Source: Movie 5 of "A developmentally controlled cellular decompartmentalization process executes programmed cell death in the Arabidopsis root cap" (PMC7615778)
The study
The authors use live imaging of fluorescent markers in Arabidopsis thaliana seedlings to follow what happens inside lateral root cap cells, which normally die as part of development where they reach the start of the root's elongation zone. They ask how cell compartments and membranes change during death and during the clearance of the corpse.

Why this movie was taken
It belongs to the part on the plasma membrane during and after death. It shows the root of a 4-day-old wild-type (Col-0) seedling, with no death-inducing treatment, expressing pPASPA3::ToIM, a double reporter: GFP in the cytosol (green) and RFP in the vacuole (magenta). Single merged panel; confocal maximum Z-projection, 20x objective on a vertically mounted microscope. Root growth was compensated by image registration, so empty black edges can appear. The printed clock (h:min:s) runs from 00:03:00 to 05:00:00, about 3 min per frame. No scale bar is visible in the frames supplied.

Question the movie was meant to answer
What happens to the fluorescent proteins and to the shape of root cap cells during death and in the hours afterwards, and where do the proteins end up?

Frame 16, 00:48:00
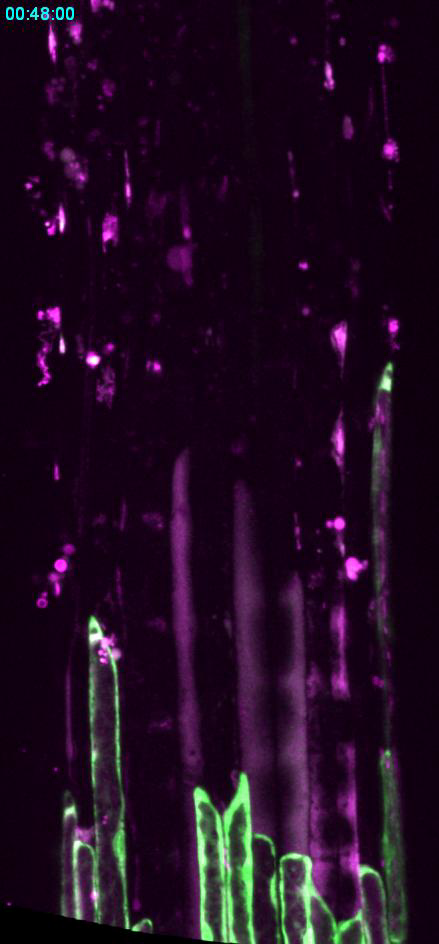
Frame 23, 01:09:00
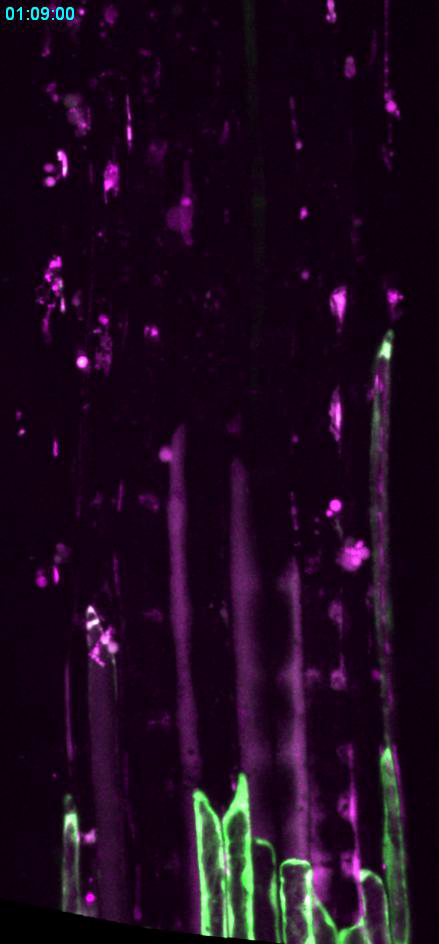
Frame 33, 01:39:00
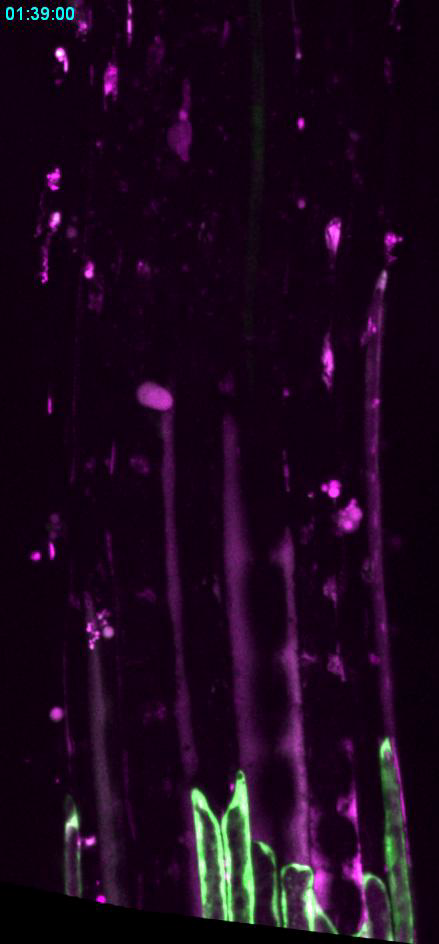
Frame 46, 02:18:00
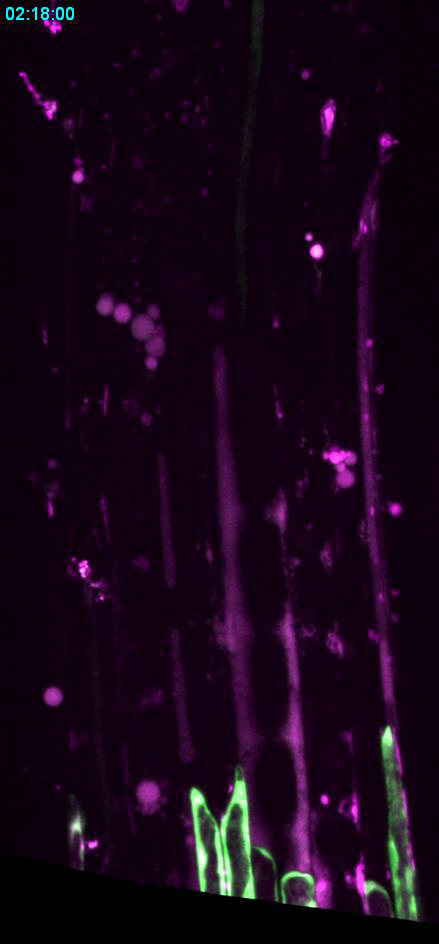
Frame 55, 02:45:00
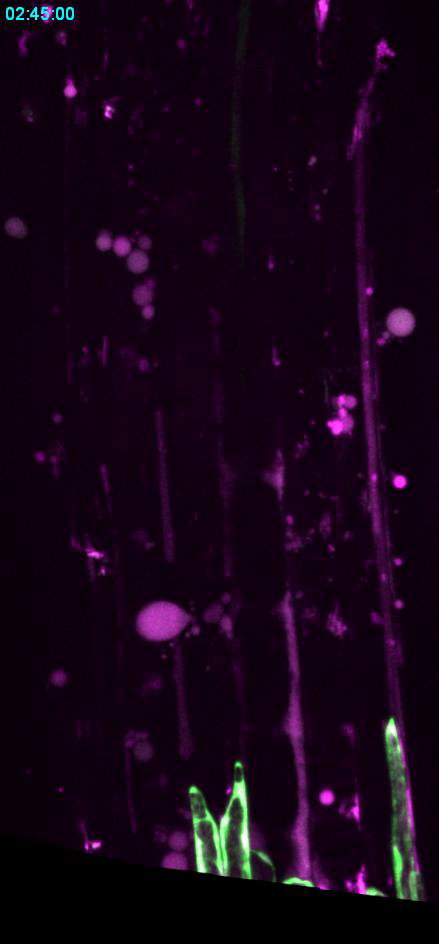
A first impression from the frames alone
Compact plug bright in both reporters at the shootward end of cells shortly before they lose GFP. Seen: the left-flank cell carries a bright end and band with overlapping GFP and RFP by frame 20, just before its GFP loss at frames 20-21. The small left cell has a similar bright end for many frames before it loses GFP (frames 52-53). The right-edge cell has an intermittently bright end from about frame 57, then a sharply bounded plug from about frame 79, before it dims (frames 91-93). Inference: cytoplasm with RFP-containing secretory compartments may condense there before death; local mixing or an overlying deposit are alternatives. The lead time varies widely, so this may be a preparatory state and not a trigger. The notes described only the right-edge patch and left its meaning open.

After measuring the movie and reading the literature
Cytoplasm plugs at root cap cell tips
In one root, four of six root cap cells seen to die carried a thick band of cytoplasm near the upper tip for about half an hour to over two and a half hours beforehand, but two cells not seen to die had it too, so it looks like a feature of older, pointed cells and not a countdown to death.

The tests that would settle the cause, single focal planes, a tonoplast or ER marker, and death rates with and without plugs, could not be run here. What follows rests on one root.

Most living root cap cells show green cytosol as a thin sheath around a large vacuole. In some tapered cells near the zone of death the shootward end differs: a dark compartment occupies the tip, and a thick band of cytoplasm separates it from the main vacuole. The band looks white because green and magenta are both strong.

The observation holds. Four of six cells seen to lose GFP carried it: left flank (loss at frames 20-21), small left (52-53), right edge (92-93), and an upper-right cell the reader missed (24-25). Two of six did not: a blunt cell between the first two, with only a thin cap, and the central cell, already dying at frame 1 with end cytoplasm but no tip compartment.

Timing weakens the interpretation. Leads are about 36, 40, at least 48 and at least 150 min. The right-edge plug dispersed and reformed. Both V-shaped central cells gained the structure from about frames 30-40 and left the image still green more than 100 min later; they may have died afterwards. This is not a short warning. A feature of older, narrow cell ends is the simpler reading, but age and shape were not separated.

Red is probably real RFP. The right-edge apex keeps its red when green halves. However, red fell along with green in the right-edge plug (255 to 174) and the small plug (119 to 72), and green is often saturated, so some bleed-through remains possible. In unsaturated pixels the left plug is only slightly redder than side cytoplasm (0.79 against 0.71), with the nucleus at 0.50. RFP within secretory compartments fits, but no organelle marker tests it. Movie 2 gives mixed evidence: an ER-rich shootward cap in one dying cell and not its neighbour. None of five other movies shows the band, though they have blunt cells and other markers.

One lead remains. In the left cell, the only one with tip and body both visible at death, the tip stayed distinct for about three frames after the body filled. Debris overlaps that tip, and the central cell's end mixed at once, so a separately dismantled tip compartment is only a possibility.

The paper does not report this; Figure 2I omits both flanks. The nearest paper opened, PMC9245187, describes late vacuole and organelle remodelling in living cap cells. Fendrych 2014 was not available.

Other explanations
(1) Preparatory condensation specific to coming death, about 12%. For: 4 of 6 dying cells. Against: 2 of 6 dying cells lack the band; 2 of 2 tapered living cells have it; leads range from about 36 to at least 150 min; it dispersed and reformed in one cell. The living cells left the image, so later death is not excluded. (2) Projection overlap or surface debris, about 10%. For: debris sits on the left cell's end throughout and a vesicle crosses the right-edge cell at frame 77. Against: bands in the small and right-edge cells are clean of it, fixed to the tip, and lose green with their cell. (3) Bleed-through plus saturation as the whole cause of white, about 8%. Against: bright green nuclei are low in red; apex red holds when green halves in the right-edge cell. For: red does fall with green in two plugs, and green is saturated before death. (4) Death-phase vacuole shrinkage as in the central cell at frames 1-3 or Movie 2 at 30-36 min, about 5%. Against: these bands occur in fully green cells.

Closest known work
PMC9245187 (passages opened) is nearest: outermost root cap cells move organelles and vacuolate over hours before detachment. Same: living cap cells reshape vacuole and cytoplasm late in life. Different: mainly columella cells, and no banded shootward plug in the passages read. Left as new: the tip compartment and band in tapered lateral root cap cells, in one root. PMC7615778 (source, passages opened): same movie, no plug. PMC10980337 (commentary, opened): same death sequence, no plug. PMC1190192 (search abstract only): tonoplast architecture in tobacco cells. PMC11556792 and PMC10231456 (search openings only): root cap death and clearance. Fendrych et al. 2014, which introduced ToIM, was not found in PMC and not read; it could already show this.

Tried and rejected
Debris as sole cause: rejected for the small and right-edge cells. Bleed-through as sole cause: unlikely but not fully excluded, since red also fell with green in two plugs. Strong red enrichment over other cytoplasm: not supported (0.79 against 0.71). A fixed or short warning before death: not supported. Spliced or repeated frames: none, frame differences 2.2-6.3. Displayed red and blue are one magenta signal (r 0.97) and compression is blocky, so ratios are approximate.

